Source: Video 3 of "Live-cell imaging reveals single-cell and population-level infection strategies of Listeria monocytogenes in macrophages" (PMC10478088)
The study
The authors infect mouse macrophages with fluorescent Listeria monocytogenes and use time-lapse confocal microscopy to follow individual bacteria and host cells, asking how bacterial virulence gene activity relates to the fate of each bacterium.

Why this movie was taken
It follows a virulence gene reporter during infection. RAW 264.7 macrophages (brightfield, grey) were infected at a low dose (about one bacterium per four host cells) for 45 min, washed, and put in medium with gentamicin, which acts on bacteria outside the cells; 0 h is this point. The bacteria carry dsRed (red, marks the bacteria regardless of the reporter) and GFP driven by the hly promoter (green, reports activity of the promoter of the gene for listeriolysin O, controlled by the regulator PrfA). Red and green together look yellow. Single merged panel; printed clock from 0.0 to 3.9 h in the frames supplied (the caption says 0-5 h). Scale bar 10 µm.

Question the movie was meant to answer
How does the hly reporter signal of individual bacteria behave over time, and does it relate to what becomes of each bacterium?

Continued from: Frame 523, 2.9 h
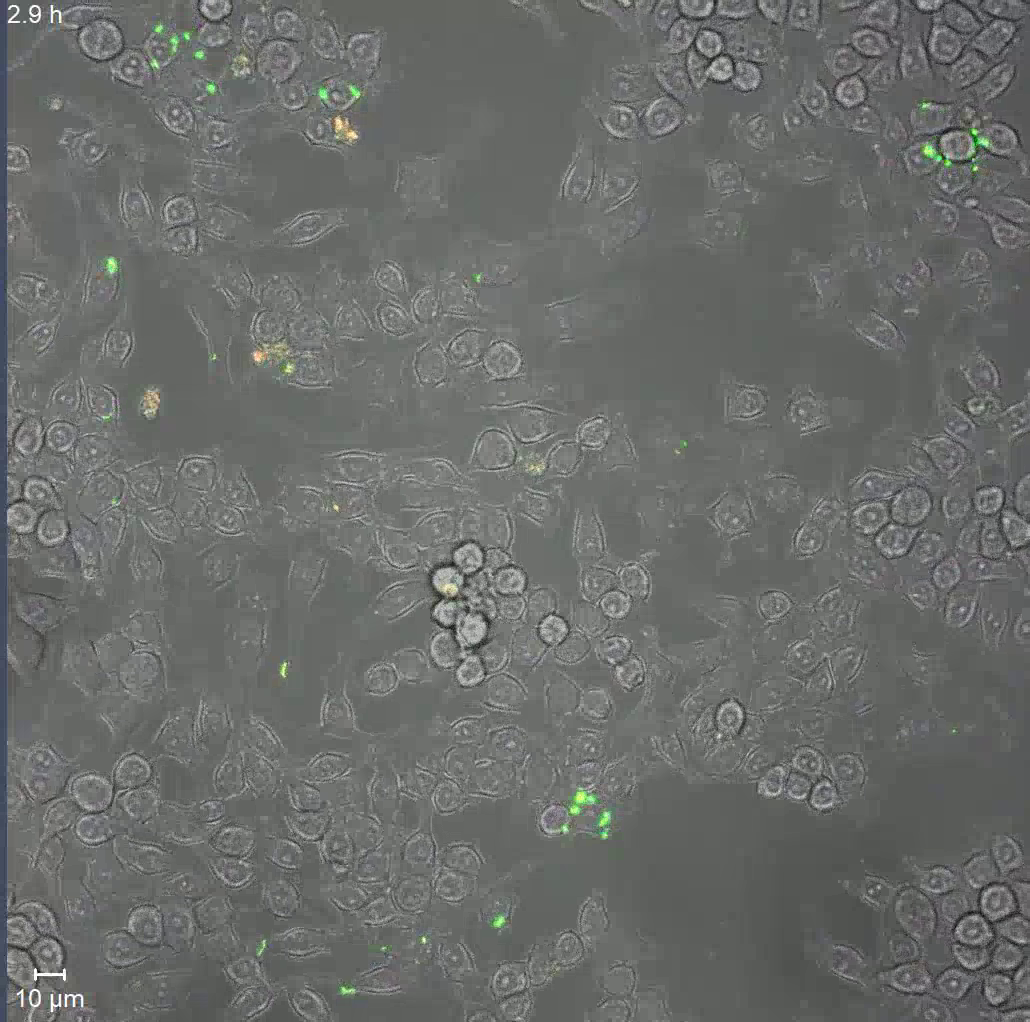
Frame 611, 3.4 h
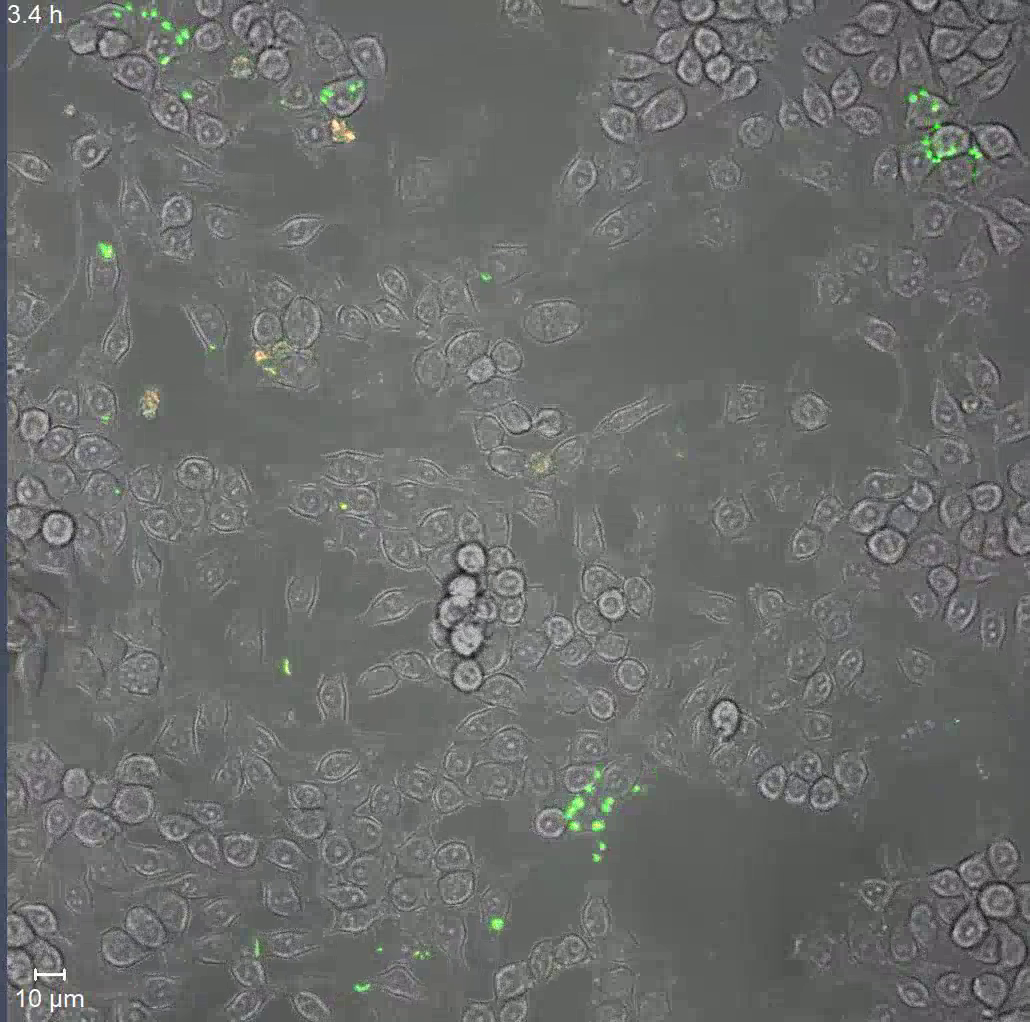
Listeria in the main foci are now spreading over neighbouring macrophages. In the lower-central focus, bacteria sit in two compact patches at about 3.0 h, then disperse in steps into about ten or more spots spanning roughly 25-28 µm, about twice the earlier width, so my view that they remained confined now looks wrong. More GFP-positive area together with wider spread favours multiplication plus cytosolic, actin-driven movement, but host rupture or clumps coming apart remain possible. The upper-right bacteria similarly extend onto the host above. GFP stays strong in all these bacteria.

Spread is not universal: the left-edge macrophage keeps its cluster compact, and the late-activating bacterium in the lower macrophage has become one bright GFP patch that does not scatter. The lower-left rod, left behind in the gap by its former host, bends and straightens without growing, as expected for an extracellular bacterium held back by gentamicin.

The dual-signal spot in the rounded clump vanishes by 3.1 h, supporting debris or focus. Hosts still divide, including a large rounded macrophage beside the upper-left bacteria.

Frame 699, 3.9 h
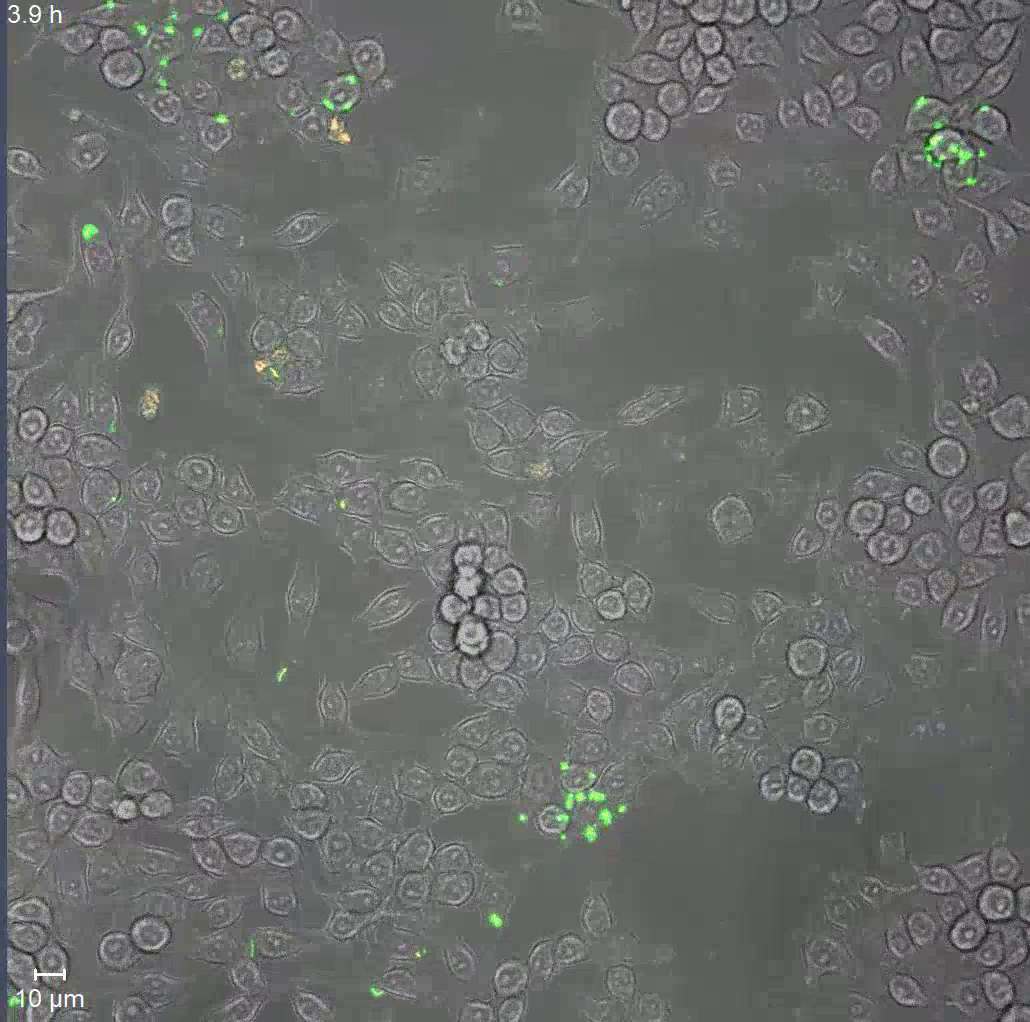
Listeria are still spreading into new territory, most clearly in the upper-left group, where an arc of GFP-bright bacteria breaks into spots scattered across several macrophages over about 35-40 µm. Multiplication followed by cytosolic, actin-driven spread is probable, since the hosts themselves shift far less. In the upper-right group, bacteria thicken around a rounded host and reach both neighbours above it, favouring growth as well as movement. The lower-central bacteria rearrange around a few hosts from frame to frame; their GFP-positive area grows by about a fifth with little rise in separable spots, and only late does one lie beyond the rounded macrophage beside them.

Reporter signal still does not predict fate. The left-edge cluster grows slightly but stays compact as it moves about 8 µm with its host, and a small GFP-positive rod in a macrophage of the left cluster remains single. The small dual-signal spot in the central group also stays single. The lower-left rod, outside any visible cell, only bends. Strong hly activity therefore accompanies growth and spread but does not guarantee them, and GFP's stability may hide recent shutdown.

Several uninfected macrophages round up, probably entering mitosis.

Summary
Macrophages engulf Listeria into phagosomes that can kill them. PrfA-controlled listeriolysin O is known to open these phagosomes, letting bacteria grow in the cytosol and spread on actin. Infection begins sparse, and many rods already carry hly-driven GFP at 0.0 h. For about the first half hour, hosts shift their bacteria without convincing bacterial division. From about 0.6-1.0 h, GFP-bright bacteria probably multiply in the upper-left, upper-right and lower-central groups. In the latter two, GFP-positive area grows about 13-fold by 3.9 h, equivalent to a doubling in a little under an hour if area follows number. The lower-central mass stays compact, sends several bacteria outward just after 2.4 h, regroups, then spreads over about 25-28 µm by 3.4 h. By 3.9 h the upper-left bacteria span several macrophages and the upper-right ones crowd a rounded host and its neighbours. Cytosolic escape and actin-driven spread probably explain this, though neither is labelled. Elsewhere, a cluster stays compact in a migrating macrophage. Many uninfected macrophages divide, so the hosts remain able to proliferate.

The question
The movie answers partly. GFP stays strong in all the bacteria that clearly expand (compare 0.0, 1.0, 2.3 and 3.9 h), so sustained reporter signal accompanies growth and spread. It does not guarantee them: one GFP-positive rod in a left-cluster macrophage stays single throughout. Two other non-growing reporter-positive rods are weak evidence, because they are probably extracellular and exposed to gentamicin. The lower-left rod is left in the gap when its host moves off around 2.5-2.9 h, and the right-hand gap rod fades and shrinks from 1.0 h. The reporter also changes over time in both directions. A central rod with both signals loses its GFP between about 0.5 and 1.1 h while dsRed remains, and it never visibly grows. A dsRed-only rod in a lower macrophage probably gains GFP from about 0.5 h. The far-right dsRed-dominant bacterium shows neither GFP nor growth through 1.0 h, then is lost from view. No bacterium is seen to expand while lacking GFP, but too few are trackable for a firm relation, and killing was never demonstrated.

Early GFP need not mean cytosolic entry: hly has a high-affinity PrfA site and is expressed even in broth [PMC4945081]. In the companion actA-reporter movie, by contrast, bacteria are almost all dsRed-dominant at 0.0 h, and strong GFP is seen in some by 0.8 h.

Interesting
A reporter probably switches on late. In a lower macrophage, a dsRed-only rod dims around 0.4 h, a spot in the same host shows both signals by 0.5 h, and its GFP rises about sixfold between 1.0 and 3.9 h, forming a compact patch. Delayed PrfA activation followed by growth fits. Confidence is moderate, because the spot is very faint for several minutes; continuous z-stack tracking with a destabilised GFP would test it.

A reporter signal is lost without growth. In the central macrophage, GFP disappears while dsRed stays visible, intermittently, to about 2.5 h. Selective loss rules out simple defocus, and stable GFP should not vanish from a non-dividing bacterium by promoter shutdown alone. Phagosomal acid acting on GFP, or damage to the bacterium, is likelier. The loss is clear, its cause uncertain; a pH-insensitive reporter, LAMP1 labelling and a viability marker would help.

Bacterial groups behave differently: the left-edge cluster stays compact and grows less than twofold after 1.6 h, while the lower-central bacteria scatter. Vacuolar confinement against escape could explain this, as could differing actin motility or host rupture. The contrast is clear, the cause uncertain; LAMP1, actin and membrane-integrity markers and an actA mutant would test it.

